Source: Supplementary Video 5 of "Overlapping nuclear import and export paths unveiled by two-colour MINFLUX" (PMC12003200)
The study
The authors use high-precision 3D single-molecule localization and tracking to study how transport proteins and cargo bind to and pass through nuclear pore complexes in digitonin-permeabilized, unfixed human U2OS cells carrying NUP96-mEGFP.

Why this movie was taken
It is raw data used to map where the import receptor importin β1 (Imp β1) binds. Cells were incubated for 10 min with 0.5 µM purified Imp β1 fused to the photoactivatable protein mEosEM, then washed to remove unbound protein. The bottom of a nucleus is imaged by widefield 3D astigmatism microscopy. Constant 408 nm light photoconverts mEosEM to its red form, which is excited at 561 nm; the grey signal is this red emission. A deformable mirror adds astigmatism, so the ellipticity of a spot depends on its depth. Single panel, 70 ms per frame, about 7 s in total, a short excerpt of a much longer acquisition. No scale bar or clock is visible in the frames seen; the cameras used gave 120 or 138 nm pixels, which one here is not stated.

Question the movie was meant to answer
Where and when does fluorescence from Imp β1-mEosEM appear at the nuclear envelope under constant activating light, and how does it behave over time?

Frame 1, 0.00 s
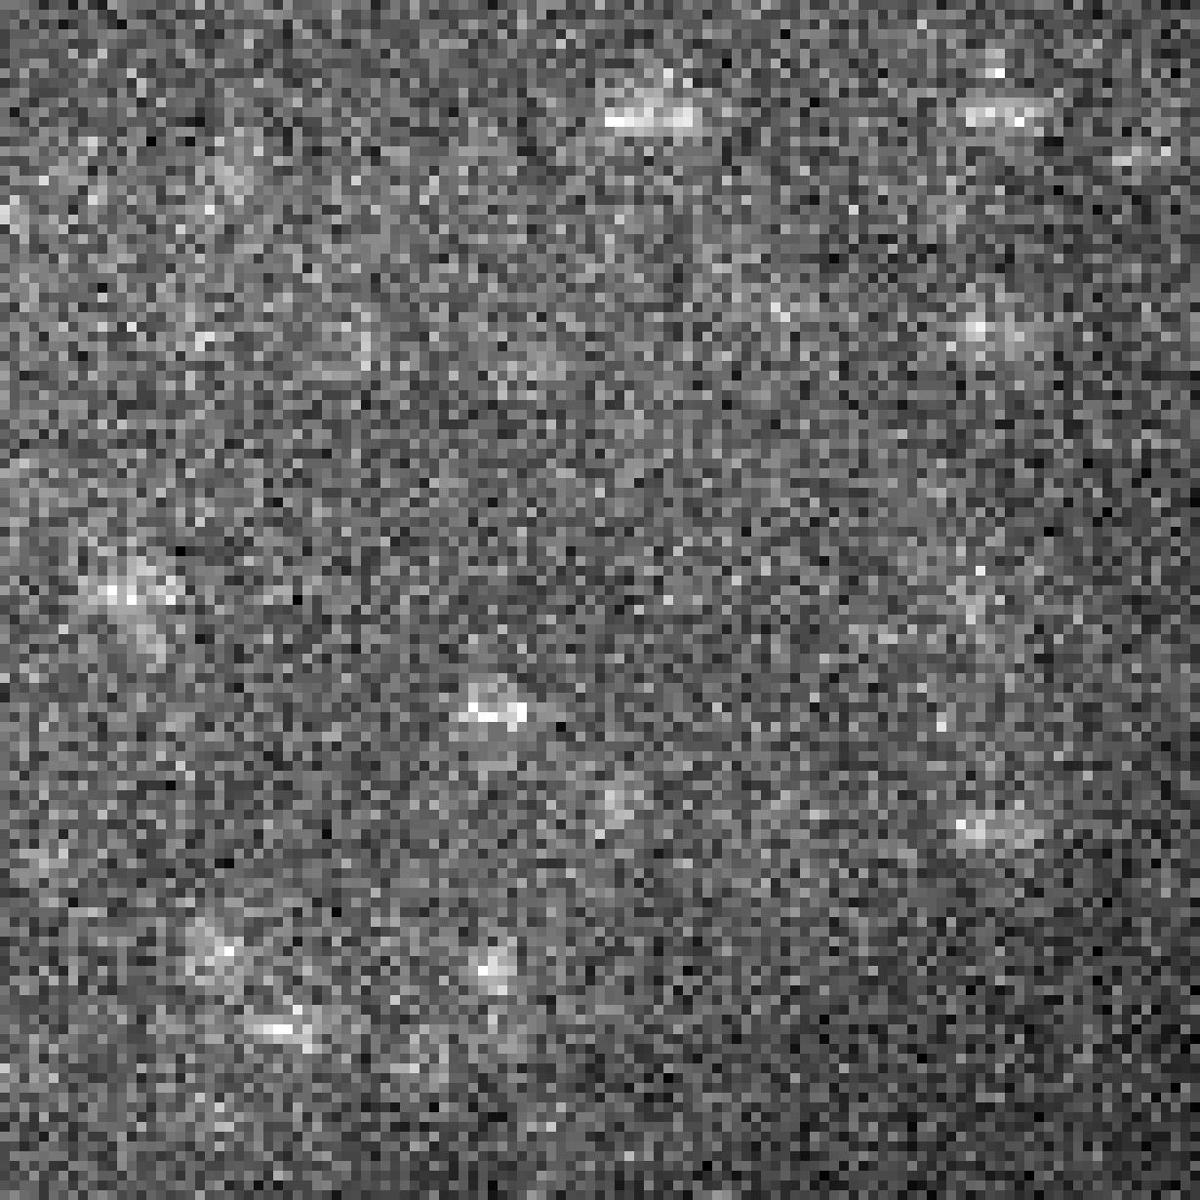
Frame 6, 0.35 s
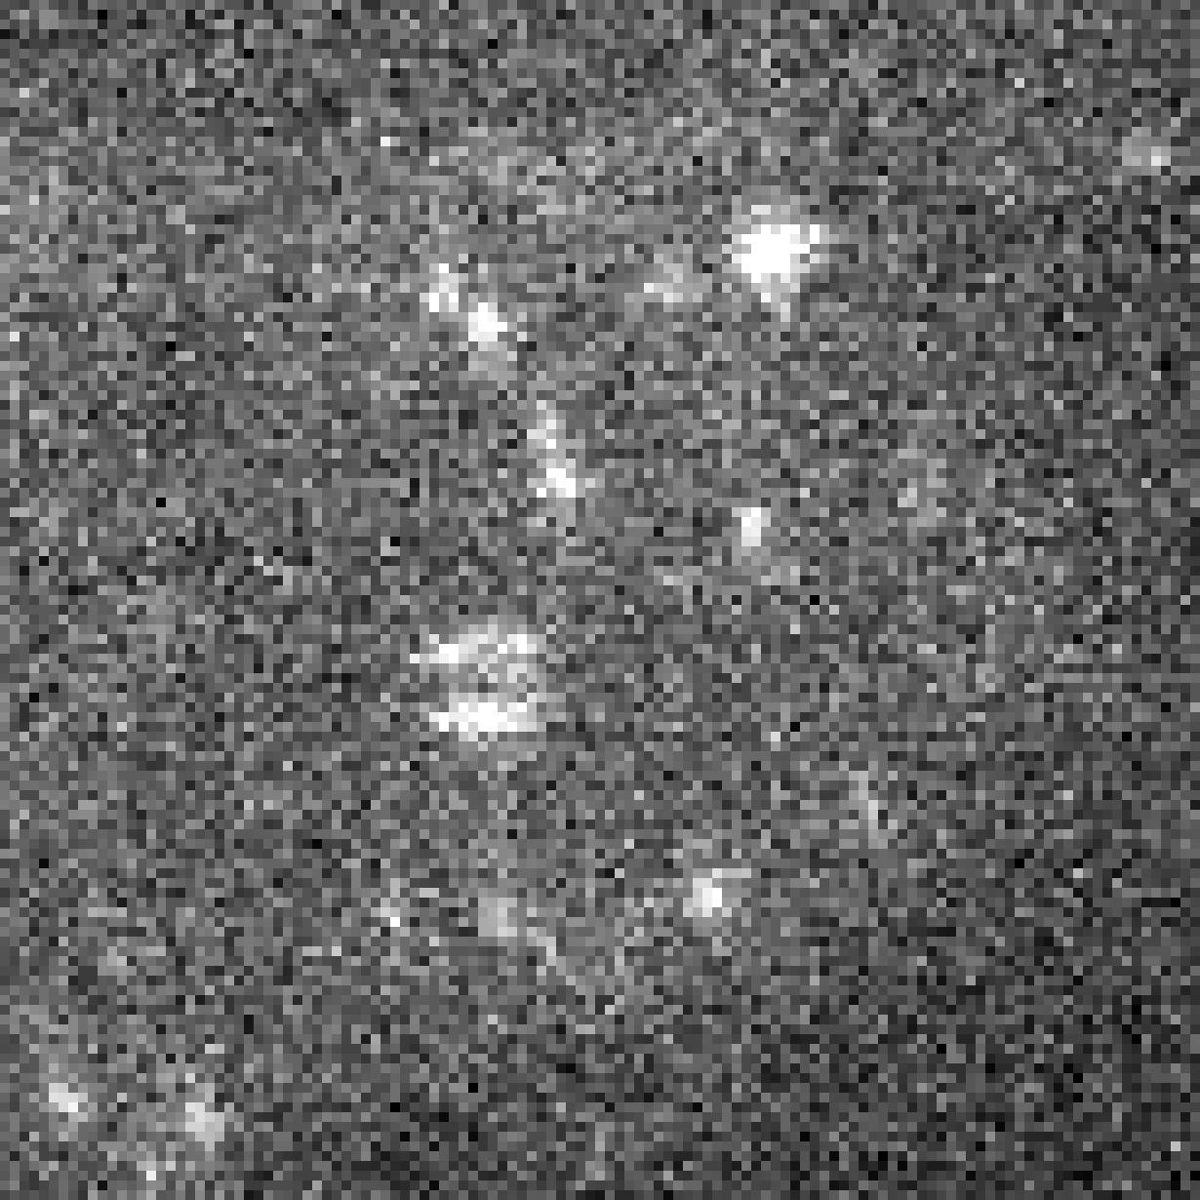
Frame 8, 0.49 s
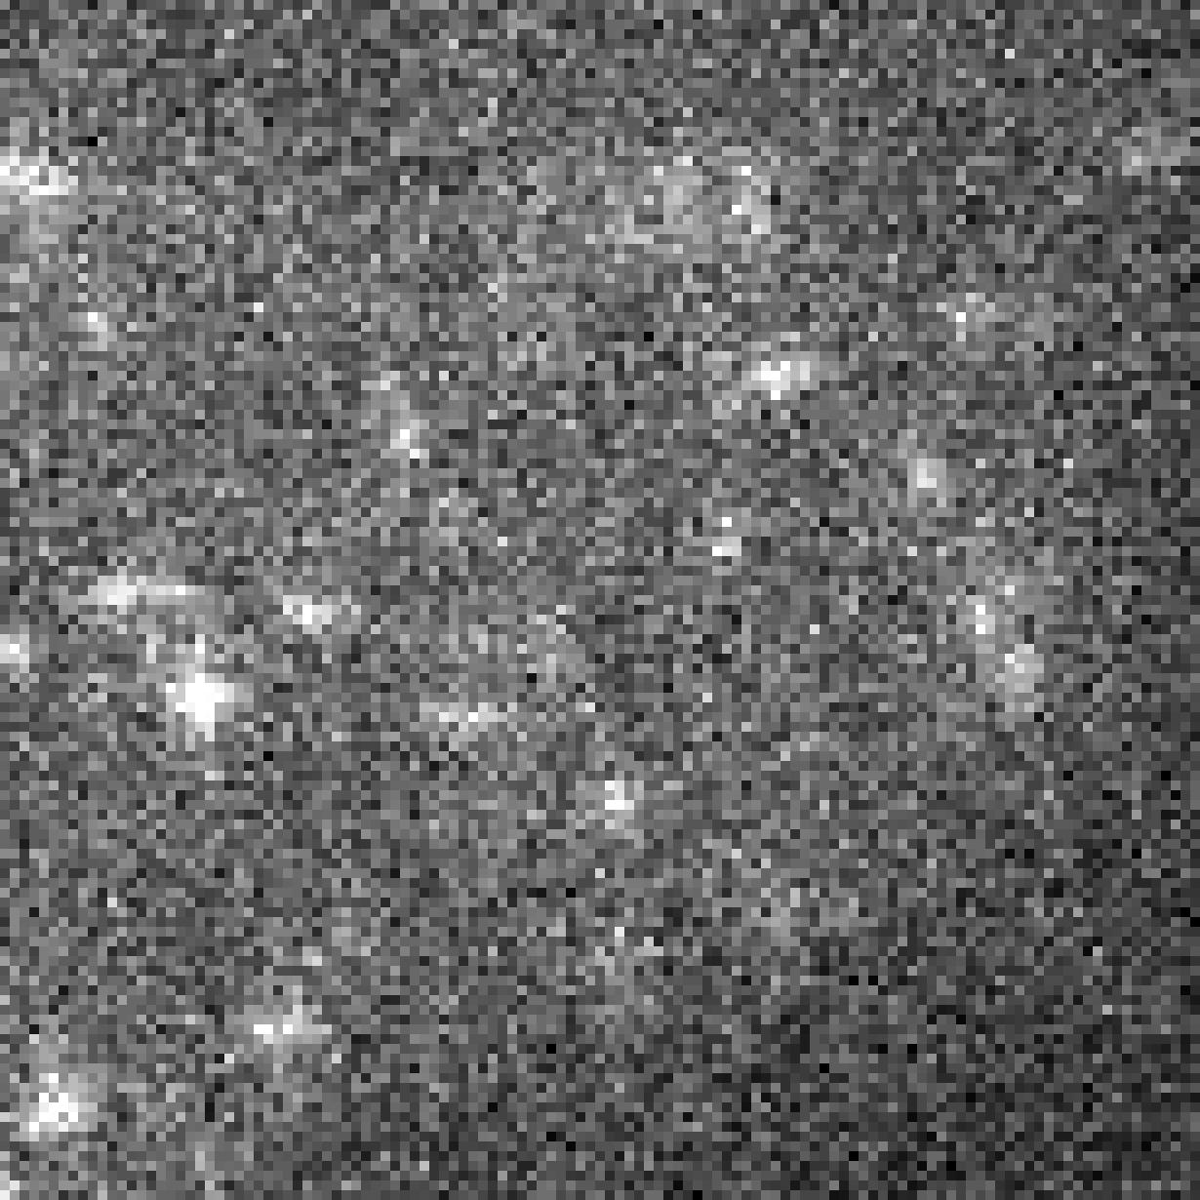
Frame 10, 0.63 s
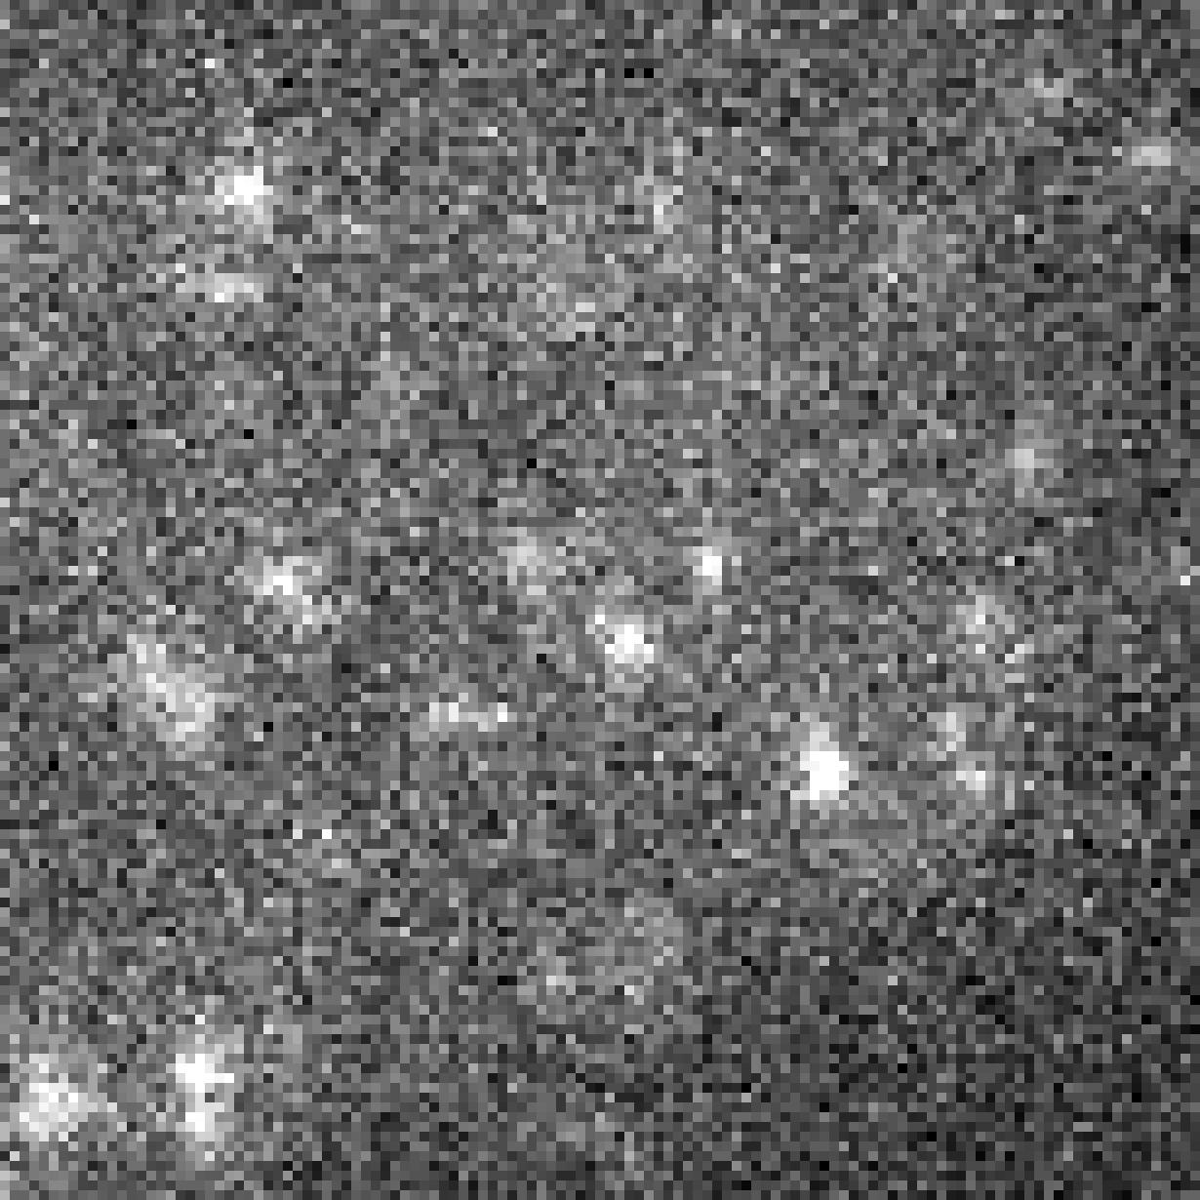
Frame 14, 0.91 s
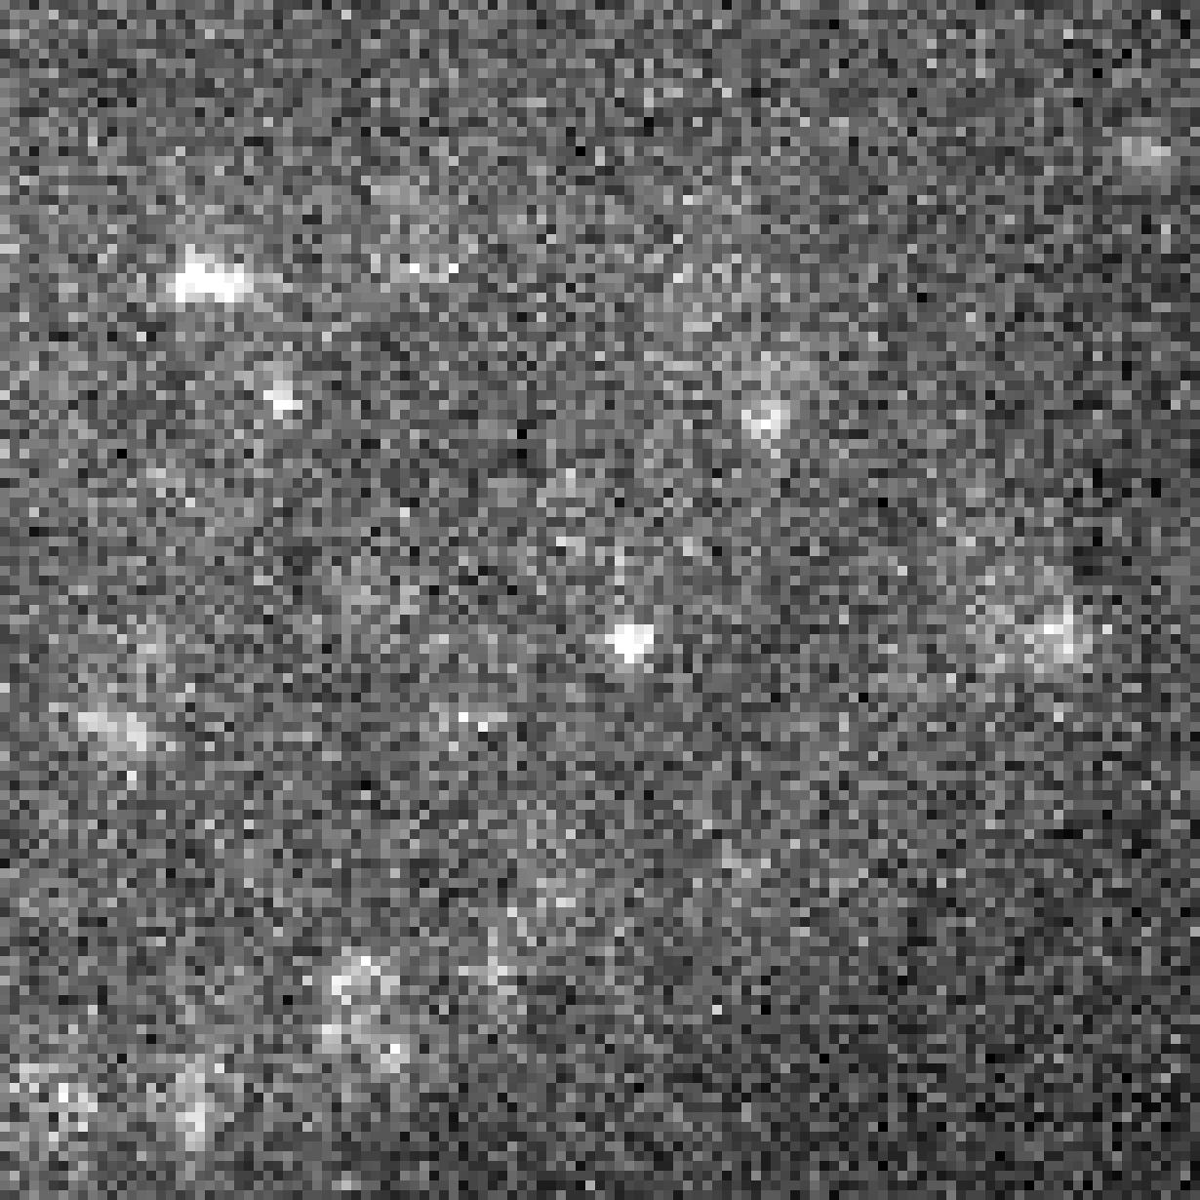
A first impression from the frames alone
Recurrent importin β emitters outside the apparent nucleus, several with the same sideways shape. Seen: besides the steady upper-right emitter, several outside positions relight. A sideways-stretched spot near the top margin, left of centre, appears at 3.36, 4.97, 5.39, 6.72 and 6.79 s. One high at the upper right appears at 0.00, 0.14 and 6.37 s. One cut by the top margin appears at 2.17, 3.15, 3.36 and 6.09 s. Spots also recur at the right margin, as at 2.80, 3.57, 3.71-3.78 and 6.72-7.00 s. Known: annulate lamellae are cytoplasmic membranes bearing pore complexes, and importin β can also stick to glass or cell remnants. Inference: relighting in place is the behaviour taken as evidence for pores inside the nucleus, so it is not specific to the envelope. The shared elongation suggests a common depth. Cytoplasmic pores, an envelope extending beyond the haze or stuck protein could explain them.

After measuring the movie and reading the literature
Importin β spots also blink outside the nucleus
In one 7-second movie of one cell, seven of fourteen fixed spots clearly beyond the visible nuclear outline lit up more than once, much like those inside; what holds them is untested, but leftover importin β stuck to cell remnants or glass is the simplest guess, and the paper's own images already show such off-nucleus signal.

No test that would settle the cause can be run here: the movie has one channel, no depth calibration and no tag-only control. What can be tested is whether the spots are there and return.

They do. Importin β1 added to permeabilized cells coats nuclear pores, and the first reader noticed flashes beyond the apparent nucleus. I reduced the movie to its native 123 x 123 pixels and detected spots per frame; 1192 bright peaks against one dark peak leaves little to noise. The clearest site, (38,5), lights in frames 33, 49, 72-74, 78-79 and 97-98, while 0 of 4 empty outside boxes light. More than 5 pixels beyond the traced edge in the upper and right field, 7 of 14 sites relight where random or locally shuffled placement gives about one; requiring 8 pixels leaves 6 of 13.

Several measurements cut the claim down. The sideways shape is shared along the top but not at the right margin, and 7% of 187 inside sites show it too. Relighting is ordinary inside, at 89 of 187 sites. The lower-right outside area is nearly empty of spots, one listed site, (66,11), sits only 2 pixels out, and the 'steady' emitter goes dark in the last two frames.

The reader's logical point stands: relighting in place does not identify a pore. Bursts and gaps did not differ from those of selected inside sites, though with few events, and the related protein mEos3.2 blinks over seconds as a single molecule. One molecule or several taking turns would both fit.

What holds these molecules is inference. Residual importin on cell remnants or coated glass is my choice at about 65%: outside spots have about a third of the nuclear density, and that density does not fall with distance, which speaks against an envelope rim alone (a check shows that such bulging occurs). Cytoplasmic pores remain possible, since small annulate lamellae exist in U2OS and importin β is found at annulate lamellae, but nothing here favours them.

The source figures already show signal outside the nucleus: puncta and threads in Fig. 4b, isolated clusters in Extended Data Fig. 9c, and dim signal before and after washes in 9i,j. I could not register this movie to 9c. The text I read does not discuss it, and Supplementary Table 2 gives only scaffold values. Pores were chosen by NUP96 clusters, so I infer these spots would not enter the averages. Only the timing, in one movie, is unreported; the other movie opened is a drawn track. I score it low.

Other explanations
1. Envelope curving up and outward beyond the haze: about 17%. For: shallow top edge; Fig. 1b shows walls bulging; another depth would change the ellipse; D lies 2 px out. Against: 6 sites relight more than 8 px (about 1 µm) out, C and B2 19-21 px; density does not decline outward; right-margin spots lack the stretch.
2. Annulate lamellae (cytoplasmic pores): about 10%. For: importin β is reported at them and small ones occur in U2OS. Against: nothing measured here separates them from stuck protein, and no NUP96 image of this field exists.
3. Neighbouring cell or unrelated fluorophores: about 8%. No untreated-cell movie tests this. Beads are unlikely: relighting sites go dark and the steady emitter is lost at the end.
Rejected: noise or compression (control boxes), whole-field drift, saturation (0.17% of samples), placement of the traced edge.

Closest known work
Nearest: PMC12003200 (opened), the source: its images of the same preparation already show off-nucleus mEosEM. Left as new: only the timing, i.e. that individual outside sites relight in place, in one movie. PMC4671610 (passages opened): importin α/β shift to annulate lamellae when these are upregulated in HeLa; immunofluorescence, not added protein. PMC13180977 (passages opened): small annulate lamellae in U2OS and importin β at annulate-lamellae foci; no photoactivated importin. PMC7536177 (passages opened): single mEos3.2 molecules relight over seconds, giving false clusters; other variant, on bilayers. PMC4375889 (passages opened): stable importin β pool at pores by STORM; passages read do not treat extranuclear signal.

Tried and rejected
Matching the movie's spot map to hand-transcribed ED Fig. 9c over 8 orientations, 0.10-0.156 µm pixels and translations gave no unique match (best r 0.20-0.25 in every orientation), so these sites could not be followed through the full acquisition; the transcription is coarse. My first null depended on one hand-traced edge; repeated with margins of 0-8 px and a local null it held. My first statement that the sites might follow the envelope rim was weakened by a check. Both nulls show that positions repeat, not why. Ellipse-to-depth conversion was not attempted: no calibration. Spots cut by the frame edge fit poorly; fits shifted to their positional bounds were dropped, and C near the top edge is the least certain shape. Lower-right outside holds only 14 well-fitted detections in 2413 px, so the pattern is not general around the nucleus. Kinetic comparison has low power, and the inside sites were hand-picked bright ones.

